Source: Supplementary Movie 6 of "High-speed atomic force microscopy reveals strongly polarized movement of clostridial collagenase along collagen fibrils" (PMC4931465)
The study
The authors use high-speed atomic force microscopy (HS-AFM) to film single molecules of ColG, a zinc-dependent collagenase from the bacterium Clostridium histolyticum, on collagen. Rat tail type I collagen is assembled on mica into flat sheets (microribbons) made of side-by-side minimal fibrils, each about 10 nm wide and 3 nm high. Purified recombinant ColG is added in buffer at room temperature. There are no cells.

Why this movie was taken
It is a close view of one ColG molecule and one minimal fibril. There is no fluorescence; the colour scale shows surface height (brighter is higher, full scale 5 nm). The same images appear twice: left without annotation, right with a white line labelled C and N for collagen polarity, an arrowhead marking the collagen fibril and an open circle marking the ColG molecule. Cropped from a 200 × 200 nm scan (100 × 100 pixels), 0.3 s per frame; printed clock 0.0 to 9.6 s. Scale bar 20 nm.

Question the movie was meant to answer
What do the marked ColG molecule and the marked collagen fibril do over these few seconds?

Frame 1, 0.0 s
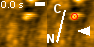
The system is one bacterial collagenase on its insoluble substrate. Collagen triple helices pack side by side and staggered into minimal fibrils, which share a polarity from C to N terminus. From other work, ColG is a multidomain enzyme: a saddle-shaped collagenase module carries the catalytic zinc and cuts before the glycine of Gly-X-Y repeats, while PKD-like and collagen-binding domains help hold it on collagen. The tight helix hides its peptide bonds, so the enzyme must gain access to single chains locally. The open questions are whether bound ColG stays put, diffuses or travels with a direction, and what becomes of the collagen beneath it.

At the start, ColG is already bound, standing up from the sheet near the C-terminal end of the drawn polarity line, with the marked fibril running on toward the N terminus. The molecule looks uneven and smeared along the scan lines, so it is probably shifting or flexing while the tip passes. Just to its C-terminal side the surface dips, which could be collagen already removed, a gap in the packing or imperfect tip tracking beside tall objects; one frame cannot decide. A second tall body further that way may be another ColG. The fibrils are only faintly resolved, and neither movement nor cutting has yet been shown.

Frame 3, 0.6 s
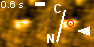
ColG is moving along its collagen track toward the N terminus while staying bound. It advances roughly 15 nm in 0.6 s, mostly along the drawn polarity axis: about 4 nm in the first 0.3 s, then about 11 nm. The tall body nearer the C-terminal end barely shifts, so drift of the sheet cannot explain this. Two steps cannot yet separate directed travel from diffusion that happened to go one way.

The enzyme first appears as a low, slanted body, then as a taller, broader one with separate peaks. Its domains may be flexing or reorienting, though movement during the scan or a second molecule beside it could look similar.

The low collagen surface now extends further behind the enzyme, its deepest part shifting N-ward with it. That favours collagen being removed or loosened over a fixed packing gap. Cleavage behind ColG could block its return and bias its motion, but that remains a guess; the fibril ahead is still only faintly resolved.

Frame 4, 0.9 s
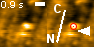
ColG is still bound and has gained a little more ground toward the N terminus, about 4 nm along the collagen axis in 0.3 s, less than in the previous interval. Its peak also shifts about 7 nm across the axis, less than one fibril width. This could be reorientation of the enzyme on its track, so uneven progress fits brief pauses or binding rearrangements as well as diffusion.

The enzyme is now one compact body, and its neighbouring lobe is gone. A tall streak only a few scan lines thick lies about 16 nm ahead: something stood there for just milliseconds. It may be a loosely bound second ColG, perhaps the former lobe, a flexible domain, or the same enzyme caught twice while moving.

The low collagen surface again reaches up toward the enzyme's C-terminal side. It is no wider than before, but its N-ward edge has advanced some 7 nm, following the enzyme. That strengthens the link between ColG's passage and collagen loss or loosening, without showing cleavage itself.

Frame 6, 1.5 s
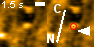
ColG has paused: it keeps essentially the same place along the collagen axis for 0.6 s after its earlier advance. At 1.2 s its peak swings about 6 nm sideways and looks lower, then returns and partly regains height. That suggests a tethered enzyme rocking or changing conformation, perhaps while its catalytic module engages a chain, but hydrolysis cannot be seen here. Pure sliding diffusion would more often show back-and-forth steps, though two intervals are too few to exclude it.

The surface just behind ColG is now lower and more sharply bounded, so collagen loss or loosening seems to go on, or become clearer, while the enzyme stalls. A tall body, probably another ColG, now stands about 30 nm behind, over the C-ward part of the low area, so some collagen may remain there.

The brief object ahead is gone. Off to the side, another tall body appears and shifts roughly 13 nm N-ward, possibly a ColG on a neighbouring fibril.

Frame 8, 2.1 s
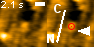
ColG stays paused: along the collagen axis it shifts by only about 2 nm over this 0.6 s, within the jitter between scans. It keeps much of its height at 1.8 s, then by 2.1 s is lower and broader, with its peak about 4 nm to one side. The enzyme is probably flattening or rotating on its fibril, perhaps closing its saddle around collagen, though partial detachment or tip compression would look similar.

The collagen behind it becomes a deeper, more uniform pit, roughly 20 nm long, while the N-ward edge stops beside the stalled enzyme. That the edge and ColG halt together supports a link between enzyme travel and collagen loss.

The tall body over the pit is gone at 1.8 s, exposing low surface there, so my suggestion that collagen remained beneath it is weakened. A body seen at the pit's C-ward rim at 2.1 s may be that ColG relocated, or another one. The probable ColG off to the side largely holds its place.

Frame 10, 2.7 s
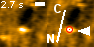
ColG ends its pause and resumes travel toward the N terminus. It holds the same place until 2.4 s, then advances about 7 nm along the collagen axis by 2.7 s, with little sideways shift. It regains height before moving and stands tallest after the step, so its flattening was reversible. The enzyme may be opening or re-erecting its domains as it releases one binding site and takes the next, though a change in tip contact could also raise it.

The pit follows: its N-ward edge advances by a few nanometres and stays just behind ColG. It is now a trough about 35 nm long, running roughly along the polarity line. Its deep core is some 15–18 nm across and its half-depth width 22–24 nm, so one or two fibrils' width of collagen is low. Growth along this track fits collagen loss better than a fixed packing gap, and paired pausing and advance favour processive, cleavage-biased travel, though hydrolysis itself stays invisible.

The tall body on the C-ward rim is gone by 2.7 s, leaving only a thin streak further C-ward. The probable ColG off to the side has lost most of its height, perhaps by detaching or changing shape.

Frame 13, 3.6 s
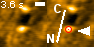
ColG pauses again: after its step it gains no net distance toward the N terminus in 0.9 s, wavering only 2–4 nm along the collagen axis. At 3.0 s it looks low and streaked, its marked position about 6 nm sideways, and it stays low at 3.3 s. By 3.6 s it is compact and tall again. Tall at both ends with a low phase between, this second stall suggests a repeated conformational or binding cycle, perhaps working on collagen chains before the next step, though unstable tip contact could mimic it.

The pit's N-ward edge also stops just behind ColG. A continuous ridge, probably the neighbouring fibril, now borders the pit, so the loss is bounded on that side and spans only one or two fibrils.

A thin bridge crosses the pit at 3.3 s, perhaps a loose collagen remnant or a passing enzyme. At 3.6 s a tall body, probably another ColG, sits about 40 nm behind, over the C-ward end. The pit therefore looks shorter because it is covered, not necessarily because collagen has refilled it.

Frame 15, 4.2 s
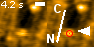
ColG steps toward the N terminus again. It holds its place through 3.9 s, then lies about 7–8 nm further along the collagen axis by 4.2 s. Fixed parts of the sheet also appear shifted by roughly 1–3 nm the same way, so the enzyme's own step is probably nearer 5–6 nm. This time it ends low and streaked, whereas it stood tallest after the last step. My suggestion that re-erecting accompanies each step is therefore weakened, and the height changes may instead be flexing of a tethered enzyme.

The pit's N-ward edge stays put while ColG is paused, then advances with it by about 4–6 nm, part of which is the same drift. This second paired stall and step supports directed, cleavage-coupled travel over free diffusion, though less strongly than the drift-free step at 2.7 s.

The tall C-ward body, probably another ColG, is low at 3.9 s. By 4.2 s a tall one stands about 17 nm to the side of its 3.6 s place, and the pit beneath is exposed for over 40 nm, as expected if it had been covered rather than refilled. Low ground now also spreads over the bordering ridge, so loss or loosening may be extending sideways.

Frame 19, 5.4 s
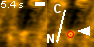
ColG enters its longest pause so far. After about 2 nm of N-ward shift by 4.5 s, within the jitter between scans, it holds its axial place through 5.4 s, swinging about 4 nm sideways at 4.8 s and partly back. It is already low by 4.5 s and stays equally low through 5.4 s, a compact body standing only a little above the collagen ahead. It may be settling around its fibril while working on chains, although partial detachment would look similar.

The pit's N-ward edge also stays just behind the enzyme, a third shared stall that fits travel limited by collagen processing. By 5.4 s the pit looks shallower and its deepest strip narrower, perhaps because loose collagen or mobile enzyme lies in it, or because the tip tracked it differently.

The bordering ridge is clear again by 4.8–5.1 s, so my suggestion of loss spreading across it is weakened; the tall neighbour may have disturbed tip tracking. That neighbour, probably another ColG, is gone by 4.5 s, while the marked enzyme stays bound.

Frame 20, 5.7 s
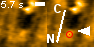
ColG stays in its long pause: over these 0.3 s it gains nothing along the collagen axis and shifts only about 2 nm sideways, within scan jitter. It remains low, barely rising above the collagen around it, so the flattened state seen at 5.4 s persists. That would suit an enzyme seated closely on its fibril, though weak binding or tip compression is not excluded.

The pit's N-ward edge also holds just behind ColG, so the shared stall continues. Inside the pit, the deepest area is broader again, and part of the faint raised material seen at 5.4 s is now low. The shallowing was therefore probably temporary rather than collagen refilling.

About 50 nm behind, a tall, two-peaked body now sits over the pit's C-ward end, its peaks some 14 nm apart. It could be two ColG molecules, or one extended or moving during the scan. Frayed collagen ends there may favour binding, but that is a guess; the pit looks shorter because this end is covered.

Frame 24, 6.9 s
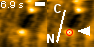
ColG remains in its long pause but is not rigidly locked. It wavers about 4–6 nm back and forth along the collagen axis and ends about 4 nm C-ward of where it was at 5.7 s. Such swings are close to scan uncertainty and gain no ground, so the enzyme is probably rocking at one binding region, though short diffusive slips are possible.

Its low state was reversible: ColG stands very tall at 6.0 s, lower at 6.3–6.6 s and tall again at 6.9 s, without advancing. Re-erection therefore does not by itself signal a step, and the flattening at 5.4–5.7 s was not lasting loss from the fibril.

The pit's N-ward edge also holds, and its deepest part becomes a narrow trough along the polarity direction, about one fibril wide. Faint parallel ridges beside it are probably intact neighbours.

The C-ward peaks now separate clearly, favouring two ColG molecules. The nearer holds its axial place while shifting sideways and does not enter the pit, perhaps because its track there is gone.

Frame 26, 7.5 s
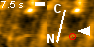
ColG ends its long pause, but its state after the move is uncertain. It stays tall and in place through 7.2 s, then by 7.5 s the tall body has gone. The marked position now lies about 7 nm further toward the N terminus and 8 nm sideways, on a low, thin streak. The axial shift matches earlier steps, so the enzyme may have stepped while flattened or moving under the tip. Detachment fits as well, because the marked spot hardly rises above the collagen.

The collagen ColG had occupied now reads slightly below the ordinary sheet, so the depression begins to extend toward the streak, but much less deeply than the trough. Full fibril loss there is not yet shown; partly digested or loose chains could remain. The trough itself also reads shallower and its deepest area shrinks at 7.5 s, which could mean loose chains in it or poorer tip tracking, so depths in this scan need caution.

The C-ward neighbour disappears at 7.2 s, exposing low surface for about 40 nm, and a tall body is back near its place at 7.5 s. That favours mobile or exchanging ColG at the pit's rim over one stably bound enzyme.

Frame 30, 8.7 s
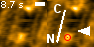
A tall ColG is again visible on the collagen track, but whether it is the same molecule is unproven. At 7.8 s no tall body stands on the track at all. The marked position has moved about 13 nm further toward the N terminus and lies well off to one side, on a spot that barely rises above the collagen. By 8.1 s a very tall, scan-smeared body stands at about the same axial place, some 15 nm across, back on the line of the original track and about 19 nm N-ward of where ColG was last tall at 7.2 s. The tracked ColG may have run ahead while flattened and re-erected, or dissociated and rebound, or a second ColG may have landed.

This ColG then appears to slip about 8 nm C-ward by 8.4 s and holds through 8.7 s. Fixed ridges shift about 1–3 nm the same way, so part of the slip is probably drift. It ends roughly 11 nm N-ward of the 7.2 s position, fitting net advance but not strictly one-way steps.

The pit again ends behind ColG and is deepest at 8.1–8.4 s, still wider than one fibril. The raised band crossing it at 8.7 s may be loose collagen or passing enzyme. The probable ColG at its C-ward rim persists.

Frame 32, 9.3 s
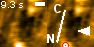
ColG makes the largest single advance of a clearly visible body in the movie. It moves only about 2–3 nm N-ward by 9.0 s, then at least 14 nm along the collagen axis by 9.3 s, with little sideways shift. The C-ward neighbour stays almost still, so drift cannot explain the jump. ColG stands very tall afterwards. Two smaller moves within 0.3 s, or release and rapid rebinding further along, would look the same. If this is one molecule throughout, it has travelled roughly 60 nm in 9.3 s.

The depression now reaches alongside the site ColG left, making a low track about 50 nm long. The collagen where ColG itself had stood is still near the sheet's ordinary height, and the new low ground beside it is shallower and patchy. Collagen there is probably only partly removed, and the pit's edge lags behind the enzyme more than before. ColG may therefore move ahead before the underlying chains are lost. The raised band across the pit is gone by 9.0 s, so it was not refilling. The ridge alongside persists, probably an intact neighbouring fibril.

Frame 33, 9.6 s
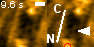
ColG stops again after its long jump. Its apparent gain is about 2 nm along the collagen axis, no more than the C-ward neighbour's shift, while its peak swings roughly 4 nm sideways. It is lower and broader than at 9.3 s, with a raised shoulder about 12 nm behind. That may be an extended domain, a second ColG or loose collagen, though the molecule sits at the crop edge.

The low collagen surface now reaches nearly to this shoulder. The N-ward part is lower than before but still uneven, as if collagen loss is catching up with the paused enzyme. Continuous ridges, probably surviving fibrils, flank it. The gap is some 25–30 nm across in its N-ward part, much as the pit was at 1.2–5 s. It has mainly lengthened rather than widened, and spans more than one minimal fibril.

If this is one molecule, it travelled roughly 60 nm in 9.6 s, about 6 nm/s averaged over pauses and steps. Net C-to-N movement with a growing depression behind favours processive, cleavage-biased travel. Hydrolysis is inferred, and rebinding near 7.5–8.1 s remains possible.

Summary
ColG is a zinc collagenase that holds onto a collagen fibril with several domains and needs local access to chains hidden in the triple helix; its activator domain unwinds collagen locally (PMC11032491). Here the marked enzyme starts near the C-terminal end of the polarity line and moves toward the N terminus by advancing and stalling. It gains about 15 nm by 0.6 s, pauses from about 0.9 to 2.4 s, steps about 7 nm at 2.7 s and again at 4.2 s (the latter partly drift), then makes no net gain until 7.2 s. From 7.5 to 7.8 s only a low, uncertain trace lies at the mark, which moves about 20 nm N-ward. A tall ColG is back by 8.1 s at that axial place, slips C-ward, and jumps at least 14 nm by 9.3 s.

The collagen behind it becomes a pit whose edge stops and advances with the enzyme, at least until 4.2 s, and which later extends as a shallower, patchy gap. The simplest reading is that ColG removes collagen as it goes, and that the lost track behind it biases it forward.

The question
The movie answers the question partly, and fairly well. The marked ColG moves about 60 nm from C to N terminus in 9.6 s, averaging about 6 nm/s, as 0.0, 2.1, 4.2 and 9.6 s show. The marked fibril is lost or loosened behind it: a small dip at 0.0 s becomes a deep pit at 2.1 s, a trough over 40 nm long at 4.2 s, and a gap ending near the enzyme at 9.6 s. Shared pauses and steps link the two, best around 2.4–2.7 s, where the sheet does not drift along.

Bond cleavage is not visible, the frames at 7.5–7.8 s leave one molecule's identity uncertain, and one track cannot prove processivity. In the paper's wider view without inhibitor, two of twelve marked molecules I could follow ran about 40–65 nm N-ward and none ran as far C-ward; with the zinc chelator o-phenanthroline, twelve of thirteen ended within about 10 nm of their start. That supports activity-dependent travel, on small numbers.

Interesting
ColG pauses and then advances about 7 nm at 2.7, 4.2 and perhaps 7.5 s. This could reflect a cycle of chain processing and release, but drift at 4.2 s and the larger jumps argue against one fixed step. My confidence is low. Many faster-scanned, drift-corrected tracks, compared with a catalytically dead mutant, would test it.

ColG switches reversibly between tall and low states without necessarily advancing, most clearly low at 4.5–5.7 s and tall at 6.0 s. The saddle or the binding domains may be flexing, though tip contact could mimic this. My confidence is low to moderate. Domain-deleted enzymes, varied tip force and single-molecule FRET could separate these.

The pit is about 25 nm wide from early on, more than one 10 nm minimal fibril, and it lengthens rather than widens, while other tall bodies, probably ColG, come and go at its C-ward rim. A neighbouring fibril may be attacked or destabilised too, or the tip may blur the pit, and exposed ends may recruit enzymes. My confidence is moderate for repeated occupancy and low for its cause. Landing rates at rims and on intact collagen, across ColG concentrations and with inactive enzyme, would test this.

